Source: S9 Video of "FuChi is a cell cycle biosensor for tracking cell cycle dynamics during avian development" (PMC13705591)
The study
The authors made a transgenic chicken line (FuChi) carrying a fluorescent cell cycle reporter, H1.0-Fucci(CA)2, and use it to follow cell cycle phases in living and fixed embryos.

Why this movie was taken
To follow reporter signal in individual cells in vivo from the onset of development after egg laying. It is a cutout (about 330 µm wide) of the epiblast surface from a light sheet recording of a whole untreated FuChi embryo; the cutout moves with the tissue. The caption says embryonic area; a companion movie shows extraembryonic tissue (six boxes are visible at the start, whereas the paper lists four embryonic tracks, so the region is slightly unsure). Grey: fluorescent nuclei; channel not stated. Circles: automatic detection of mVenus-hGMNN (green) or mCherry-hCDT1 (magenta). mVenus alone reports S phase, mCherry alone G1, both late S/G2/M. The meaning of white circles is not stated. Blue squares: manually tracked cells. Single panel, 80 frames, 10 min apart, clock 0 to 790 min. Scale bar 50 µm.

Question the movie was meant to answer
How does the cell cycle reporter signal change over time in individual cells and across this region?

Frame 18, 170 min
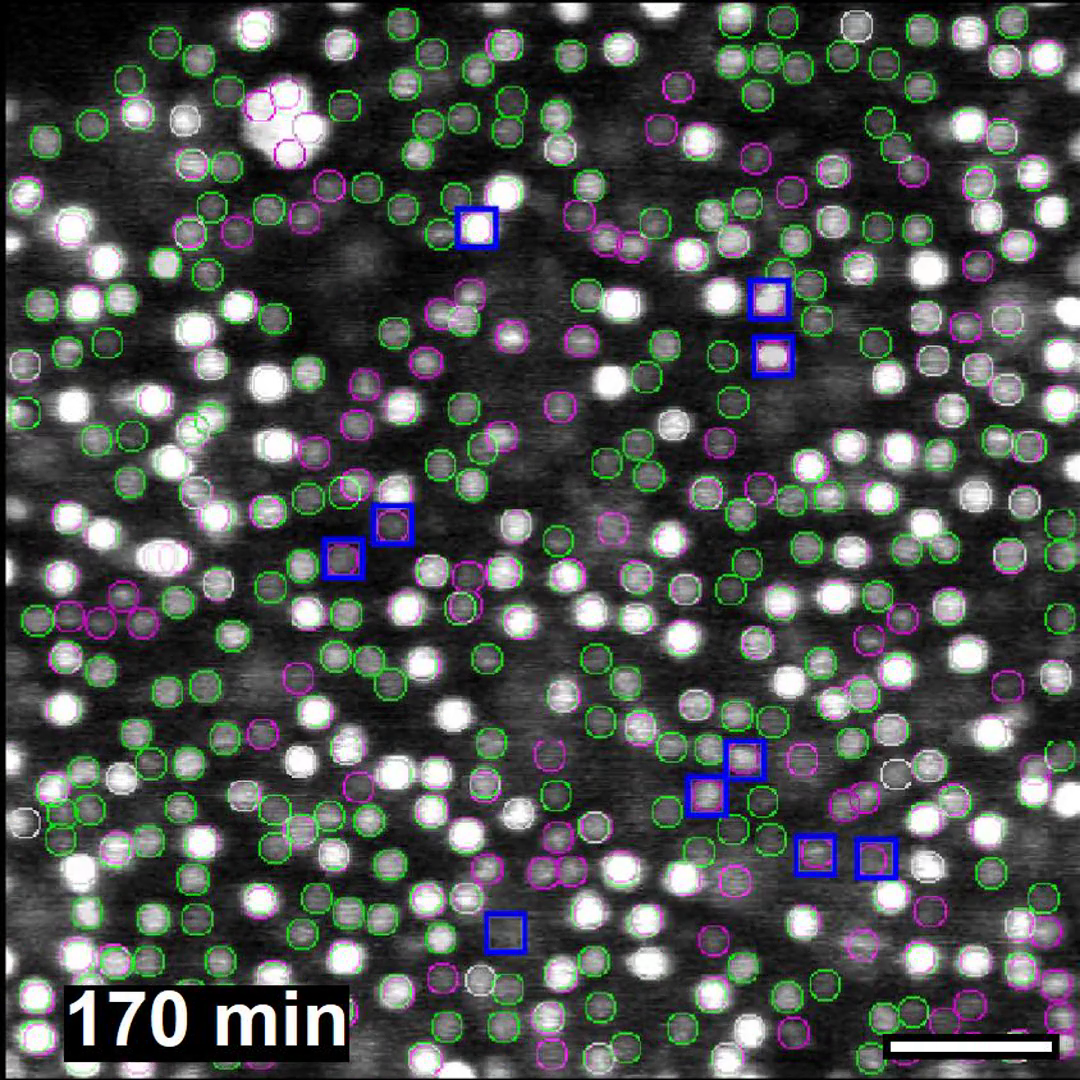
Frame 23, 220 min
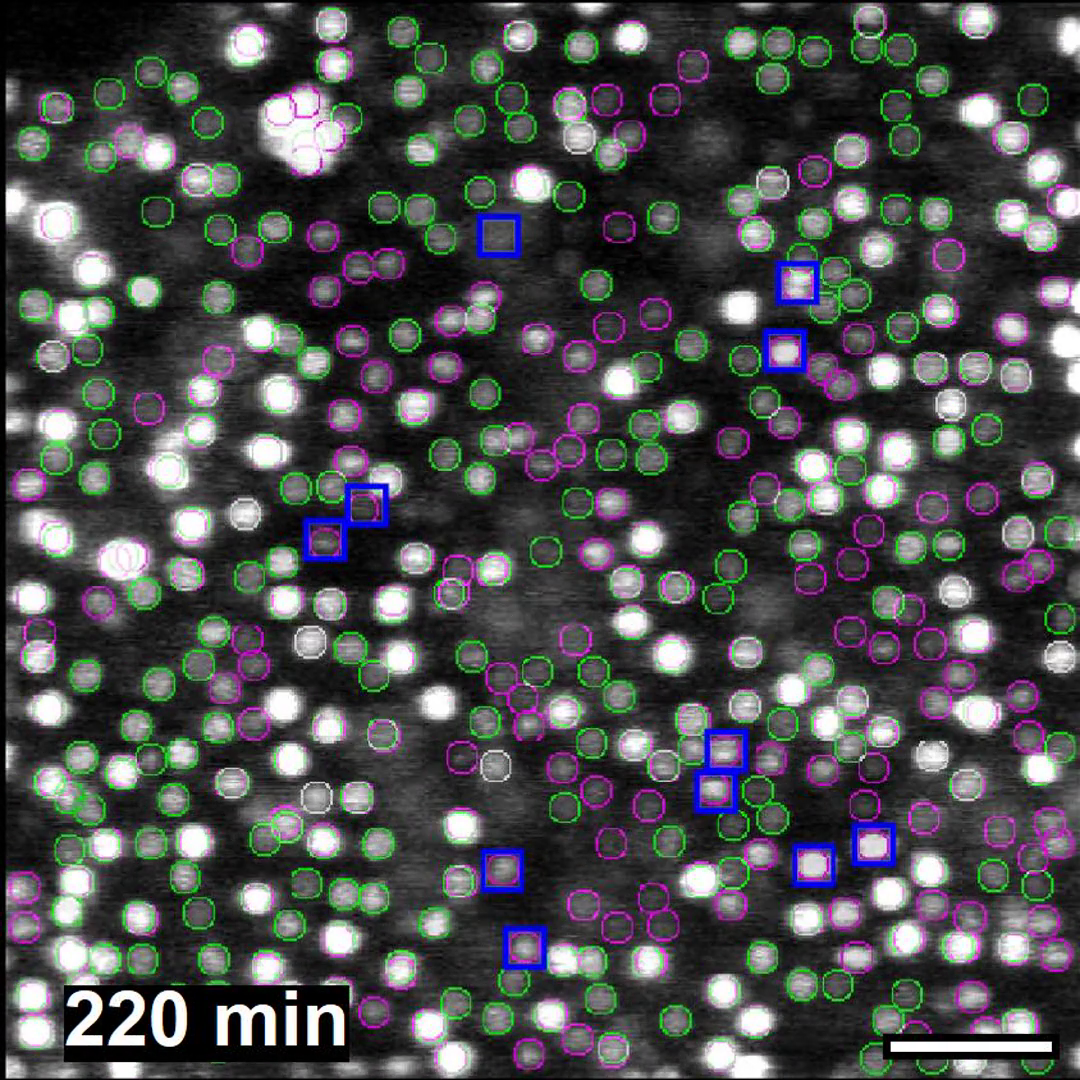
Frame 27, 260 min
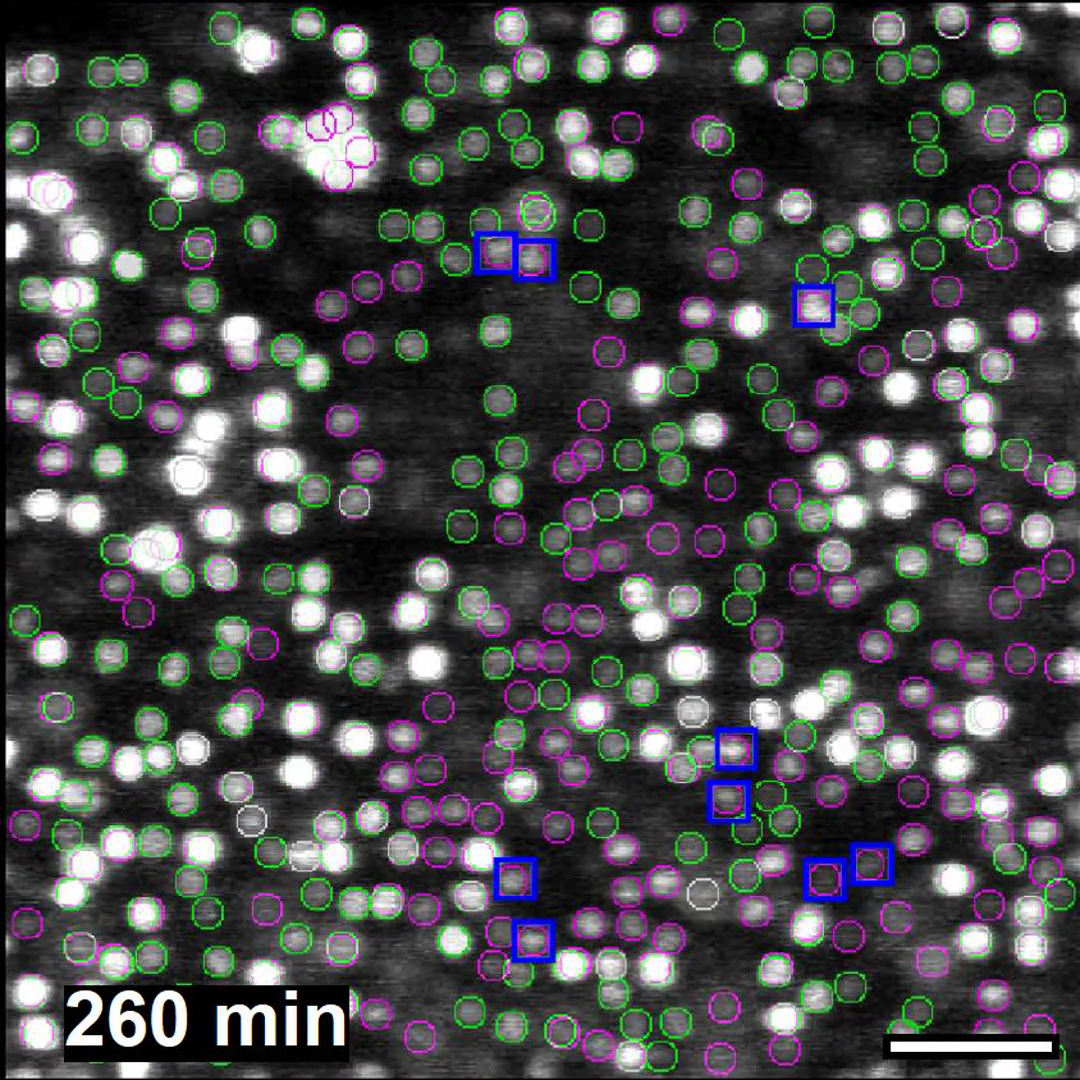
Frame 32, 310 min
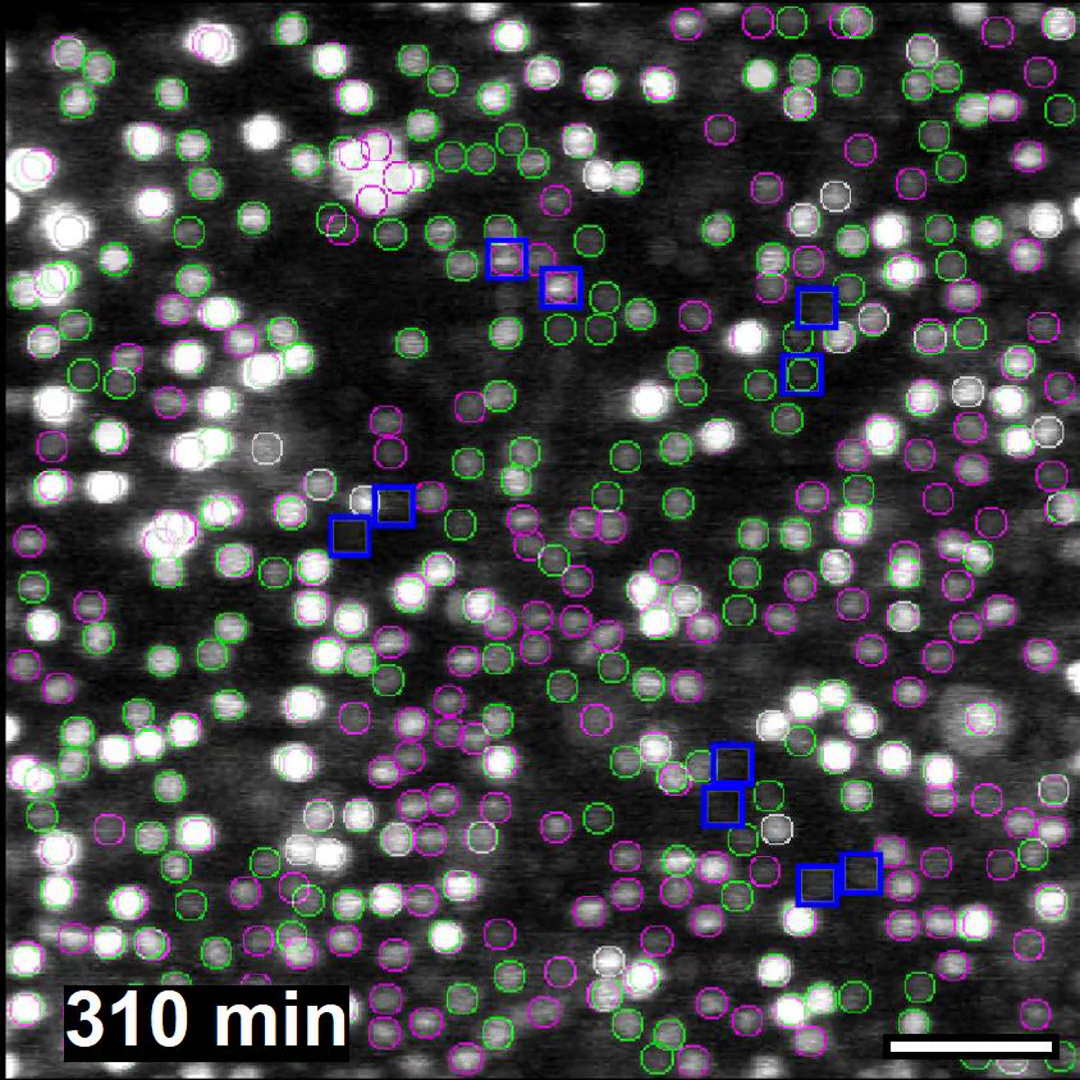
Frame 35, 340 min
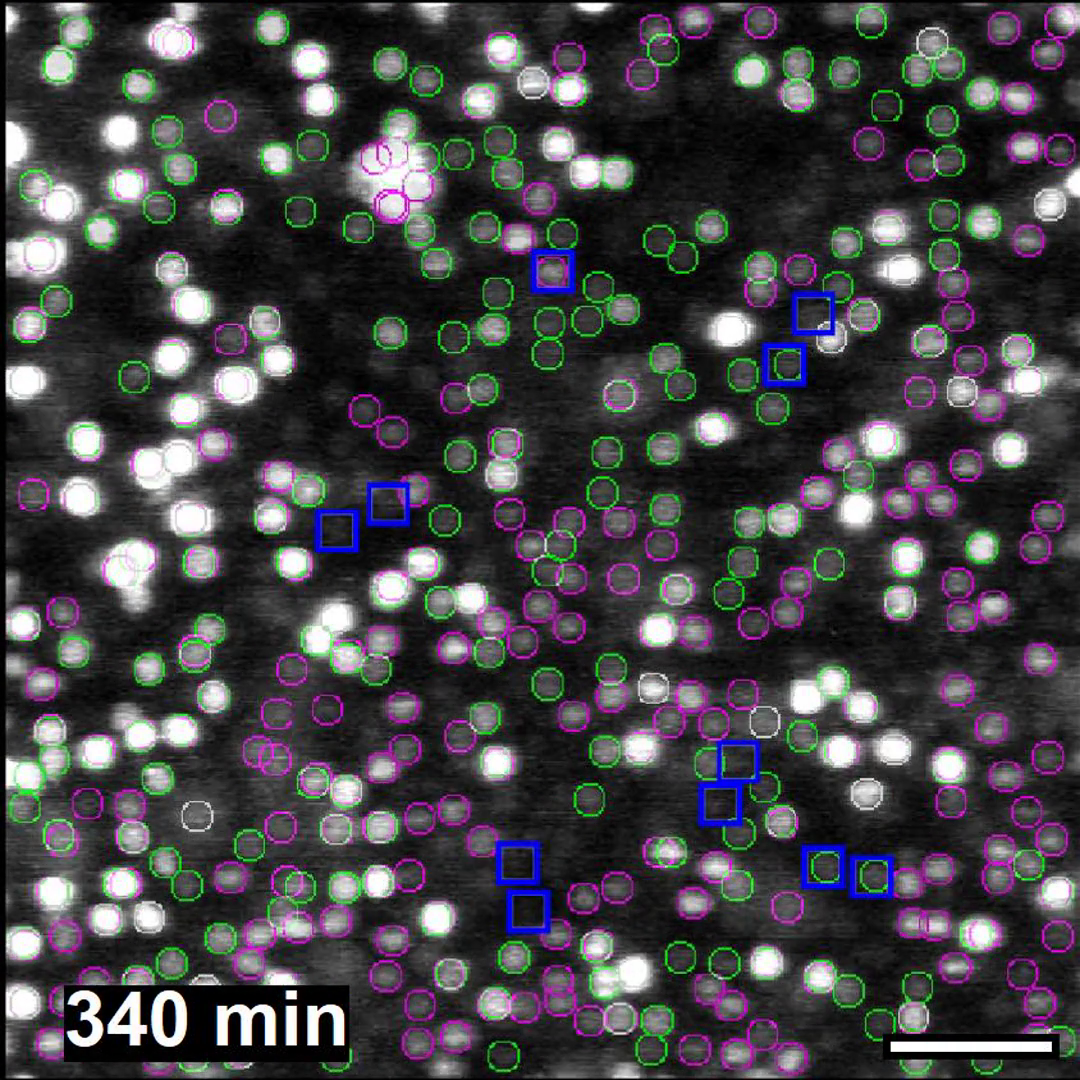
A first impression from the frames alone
Cell cycle phases go from salt-and-pepper to patches: local synchrony seems to rise over two divisions. Seen: at 0-30 min bright both-reporter cells and dim mVenus-only cells are finely intermingled. By about 290-340 min mCherry-only cells dominate the centre and right, by about 540-600 min much of the lower centre is mVenus-only, and later mCherry-only patches reappear. Established: without coupling or a shared cue, cycle variability should blur synchrony over successive divisions. Inference: staggered release of cells held in G2 by cooling, a rim-to-interior timing gradient, or neighbour coupling could build domains. Sister resemblance alone would give patches of only 2-4 cells after two divisions. Most S-phase cells at time 0 were untracked, so how they joined these patches is unexplained.

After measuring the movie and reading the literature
Cell-cycle patches: a rim gradient plus near-neighbour likeness
In one newly laid chick embryo warmed up under the microscope, nearby cells come to share cell-cycle phase, mostly because the inner side of the filmed patch runs ahead of the side at the embryo's rim; a weaker likeness between next-door cells remains, which sister cells may only partly explain.

The first reader saw chick epiblast cells go from a fine mixture of cell-cycle states to patches and asked whether neighbours were becoming synchronised. Two limits come first: I did not track every cell, so the part played by sisters is an estimate; and the main test concerns one 330 µm cutout of one embryo.

I read the detection rings back into S, G1 and both-reporter labels. The curves resemble the authors' own counts. The patches are real: cells 60-90 µm apart share state more than chance in 0 of 12 frames before 150 min and in 30 of 33 at 300-620 min. The clustering then weakens, so it is a passing peak and not a build-up over two divisions. Close neighbours were already weakly alike early on (10 of 12 frames).

The long-range part is a gradient. The inner side led into G1 in 21 of 21 frames and into the next S phase in 21 of 21, but not in the second G1 wave (6 of 16). Once phase is allowed to vary smoothly with position, 0 of 33 frames keep clustering between 20 and 90 µm. Weak patches, or very large ones, could escape this test. Why the rim differs is not shown: later timing, non-dividing edge cells (PMC9490332) or overlapping bright nuclei are all possible.

What remains is likeness between next-door cells, in 17 of 33 frames in S9 and 13 of 17 in the second cutout. Sisters are the obvious candidate: tracked daughters agree in 82% of 155 pair-frames in S9 and 67% of 15 in S10, from few mothers. Yet sisters alone fall short in S9 at all 3 times tested; in S10 the estimate spans from well below the signal to above it at one time. Cousins (PMC7018508) or weak coupling could supply the rest. Late frames, 630-720 min, also keep scattered excess in the crop.

The whole-embryo movie, probably another embryo, shows a short-range rise and a nearly static rim while the interior swings.

S9 and S10 captions appear swapped: S9 sits at the embryo rim. That explains why the gradient is so strong here.

The paper reports partial synchrony in time and plots counts; no spatial analysis appeared in what I read. Fig 7 could not be opened. Overall: a real pattern whose large scale is ordinary, with a small near-neighbour excess that lineage tracking would have to settle.

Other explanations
(a) Neighbour coupling or local entrainment, in addition to the gradient. For: S9 near-neighbour excess exceeds the sister estimate at 3 of 3 times; scattered excess in the crop at 630-720 min. Against: 0 of 33 and 0 of 17 frames beyond 30 µm after gradient removal; but weak domains would be missed and a quadratic null can absorb domains larger than about 100 µm. About 15%.
(b) Local pockets of cells released late from G2. For: most cells start in S or both. Against: 0 of 12 early S9 and 0 of 6 early S10 frames cluster at any distance once the gradient is removed. As a smooth stagger it is the best explanation itself. About 5%.
(c) Label noise or channel offset. For: channels are offset in frame 1, which could hide early clustering. Against: labels repeat at kappa 0.85-0.91 from 80 to 630 min and 40-150 min frames are still weakly clustered. About 5%.
(d) Projection, saturation and tissue thickening at the rim. For: the rim is bright, and its both-reporter fraction is higher than inside in 33 of 33 frames at 300-620 min. Against: does not by itself make the interior enter G1 and S earlier; yet it could exaggerate the gradient. Not excluded as a contributor; about 10% as the main cause.

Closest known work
Nearest: PMC13705591 (source, opened): partial synchrony in time for these same cutouts. New here: where in the cutout phases cluster, over what distance, and that a gradient accounts for the long-range part.
PMC9033001 (opened, passages): cool storage upregulates WEE1 and holds blastoderm cells at G2/M; supports a starting cohort; no spatial clustering in passages read.
PMC7018508 (opened, passages): sister and cousin cycle lengths correlate in cultured cancer and mouse ES cells, not due to spatial inhomogeneity; same lineage principle, different system.
PMC9490332 (opened, passages): chick edge cells lack phospho-H3 while cells inside divide; possibly related to the static rim, but no Fucci timing.
PMC7511600 (opened, passages): review; neighbours can intercalate between chick epiblast daughters; calls the early gastrula cycle about 6 h and uniform, unlike the gradient here.

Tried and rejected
First batch run gave no output, rerun as a check. The first sister estimate counted duplicate squares; replaced by a check. My earlier single-value prediction (kappa 0.70, 70% divided) flattered S10, where measured kappa is 0.49 on 15 pair-frames; replaced by a range. Full lineage tracking from time 0 was not attempted, so how untracked mVenus-only cells joined the patches is untested. Fresh against long-stored eggs cannot be compared here. Searches for a published spatial analysis found none, in open titles and abstracts only.

